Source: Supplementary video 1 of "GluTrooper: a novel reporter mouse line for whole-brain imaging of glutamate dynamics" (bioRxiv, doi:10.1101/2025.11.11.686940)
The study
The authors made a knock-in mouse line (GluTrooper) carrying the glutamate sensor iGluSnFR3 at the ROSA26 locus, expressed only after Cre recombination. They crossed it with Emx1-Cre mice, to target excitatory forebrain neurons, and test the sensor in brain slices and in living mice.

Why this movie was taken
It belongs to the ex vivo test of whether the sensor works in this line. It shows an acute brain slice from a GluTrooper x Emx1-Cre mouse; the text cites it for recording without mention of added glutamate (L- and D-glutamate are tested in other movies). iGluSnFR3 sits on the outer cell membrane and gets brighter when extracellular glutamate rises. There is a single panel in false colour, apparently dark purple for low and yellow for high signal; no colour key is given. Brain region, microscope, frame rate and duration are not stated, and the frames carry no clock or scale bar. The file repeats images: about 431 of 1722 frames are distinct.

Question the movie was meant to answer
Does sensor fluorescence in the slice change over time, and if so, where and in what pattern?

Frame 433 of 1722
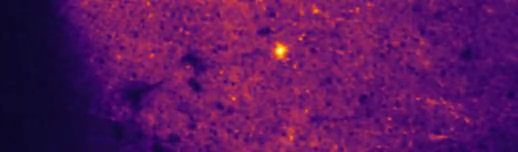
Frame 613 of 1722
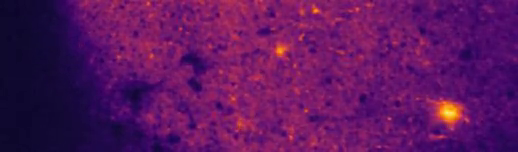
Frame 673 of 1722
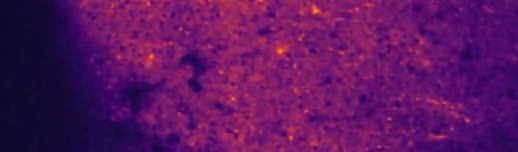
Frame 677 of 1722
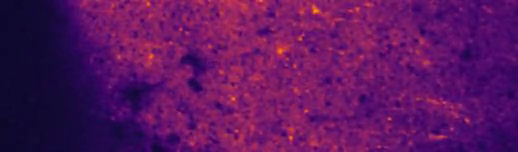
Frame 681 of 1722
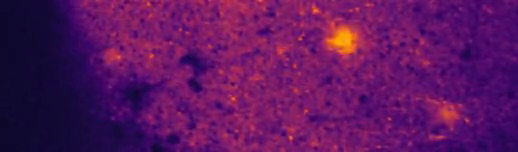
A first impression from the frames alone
A stationary source switches between a bright plateau and near-silence, then runs down. Seen: the spot is intense and compact at 433 and 443, nearly absent at 492, bright again at the same place and similar width at 541 and 590, then wanes through 613, 639, 673 and 693. Almost all other events last a few images. Inference: a plateau needs supply that matches removal, so this behaves like a channel-like or leak source that closes and reopens and finally exhausts its pool, or like a repeatedly bursting terminal cluster. The return to a similar level suggests a limited set of states, although display saturation could hide variation.

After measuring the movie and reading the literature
Glutamate hotspot flares, pauses, returns, then fades
In one mouse brain slice, one fixed spot about 8 micrometres wide brightened for about four seconds, nearly shut off for about one and a half seconds, brightened again and faded over several seconds; the authors already plot this event in Figure 2B without discussing it.

The mechanism could not be tested: no calcium, viability or blocker data exist, and the movie smooths fast structure. What follows concerns one event in one slice.

Among 74 clear spontaneous events, one shows a bright-gap-bright-fade sequence. At x 280, y 51 a spot about 8 µm wide appears near frame 409, holds a plateau to about 466, drops to a quarter of that level by 487, returns from about 502 to a second plateau, and declines through a shoulder to a low tail by about 720. With the authors' time bar this is about 4 s on, 1.5 s nearly off, and 9-10 s on and fading (inference).

The event is real. The tissue moves by no more than about 0.15 px, and texture correlation, which seemed to fall late, is 0.97 once other events are masked. A punctum 11 px away follows the spot, but it lies in its skirt; more distant ones do not. A video refresh falls on the second rise, so that timing is uncertain by a few frames, but the published trace contains the rise too.

A switch between limited states is not shown. The plateaus match within 1% in the core, near the top of the display, but the second is 92% of the first in the unsaturated rim and about 85% in the published trace by eye. The gap is not silent and the decline is graded. A sharp notch in the published plateau is smoothed in the movie, so a train of releases is possible.

The surrounding skirt rises, falls and rises with the spot, beyond control sites. This fits spreading transmitter and a source active for seconds, though blur could contribute. Two other sites have weaker sustained phases, but none of the other 73 events repeats the sequence, and the spot is the most compact of 10 bright events. Both facts count against calling it an ordinary plume and leave room for a leak-like source. I put plume-like release at 0.55 and leak at 0.25.

The sequence appears in 0 of 2 testable other movies: not among 9 events in the D-glutamate slice, nor in the 5 longest in vivo candidates.

The source paper already shows the event as Fig. 2B ROI 2; the text mentions only spontaneous fluctuations. I could not open the two primary plume papers and know them through papers citing them. What is left as new is measurement detail. Faster raw imaging with calcium imaging and release or channel blockers would decide the mechanism.

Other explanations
1. Channel-like or leak source (swollen or injured process, anion channel) that closes, reopens and runs down: 0.25, raised because the spot is compact and flat-topped. For: two plateaus, compactness (first of 10), run-down. Against: gap at 25%, shoulder at 66%, and equal levels partly from display compression (92% in the rim, about 85% in the published trace). Discrete levels are not shown: the decline at 571-720 is graded, with a pause near 95-100 and another near 40-50.
2. Rapid train of release events blurred by sampling: a version of the best explanation, included in its 0.55, not excluded. The published trace has a sharp notch in plateau 1 that the movie shows as a shallow dip near 436-439.
3. Change in one small cell or process (swelling, sensor brightness, pH) not due to glutamate: 0.1. For: compactness. Against: the time-locked skirt. Untested.
4. Slow clearance or sensor buffering of one short release: 0.05. Buffering slows decay to about 100 ms in simulation (PMC7255799), and the signal falls fast at 466-487 and then rises again.
5. Bright object drifting in focus: 0.03. Shift at most about 0.15 px; masked texture correlation 0.97. A purely local axial movement cannot be excluded.
6. Compression or repeated-frame artefact: below 0.02. A refresh falls at 502, but the authors' trace has the same shape.

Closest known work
Nearest opened: the GluTrooper preprint itself, 10.1101/2025.11.11.686940, which plots this event without interpreting it. What is left as new is only the measurement: gap at 25%, graded run-down, unequal plateaus once display compression is considered, and compact shape.
- PMC12867824 (opened): its discussion cites plume-like glutamate events in slice cultures after chemical ischaemia and in FHM2 mice; no own plume imaging in the passages read.
- PMC12613364 (opened): cites plumes in awake FHM2 and wild-type mice as a marker of inefficient clearance; no own plume imaging in the passages read.
- PMC7889497 (Parker et al. 2021) and PMC12002667 (Ziebarth et al. 2025): the primary plume papers, not openable, known only through those two. Same: local glutamate events. Differs: migraine model in vivo, or imposed metabolic stress. Whether either shows plateau-gap-plateau events was not checked.
- PMC5114608 (opened): high local spontaneous iGluSnFR fluctuation near amyloid plaques; different setting, measured as r.m.s.
- PMC7255799 (opened): sensor buffering prolongs signals, up to about 100 ms in simulation.

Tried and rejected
- Focus and drift: not supported; local axial movement remains possible.
- Shared timing with the beaded process at (432,102), which brightens from about 385-409 and so starts close to the spot: it peaks near 490, during the spot's gap, so not a common focus or gain change.
- Two discrete levels: not supported.
- Skirt as background drift: rejected at 10-14 px for the plateaus; at 14-20 px the late skirt stays raised (5.3 at 615-655, 3.3 at 705-720; control 95th percentiles 3.7 and 2.9), so part of it may be slow background.
- My first width comparison looked only at the brightest events and made the spot seem isolated; with all 10 bright events away from the edge, three others are nearly as compact. The all-event percentiles in a check returned nan and were not used.
- My first statement that Video 4 had no long bright events came from a running-baseline scan that suppresses them; a fixed baseline finds long ones, and the 5 longest are slow drifts.
- The long-event list for Video 2 reflects the bath response and was not used.
- Keyword searches did not return the two plume papers; they came from a citing paper.

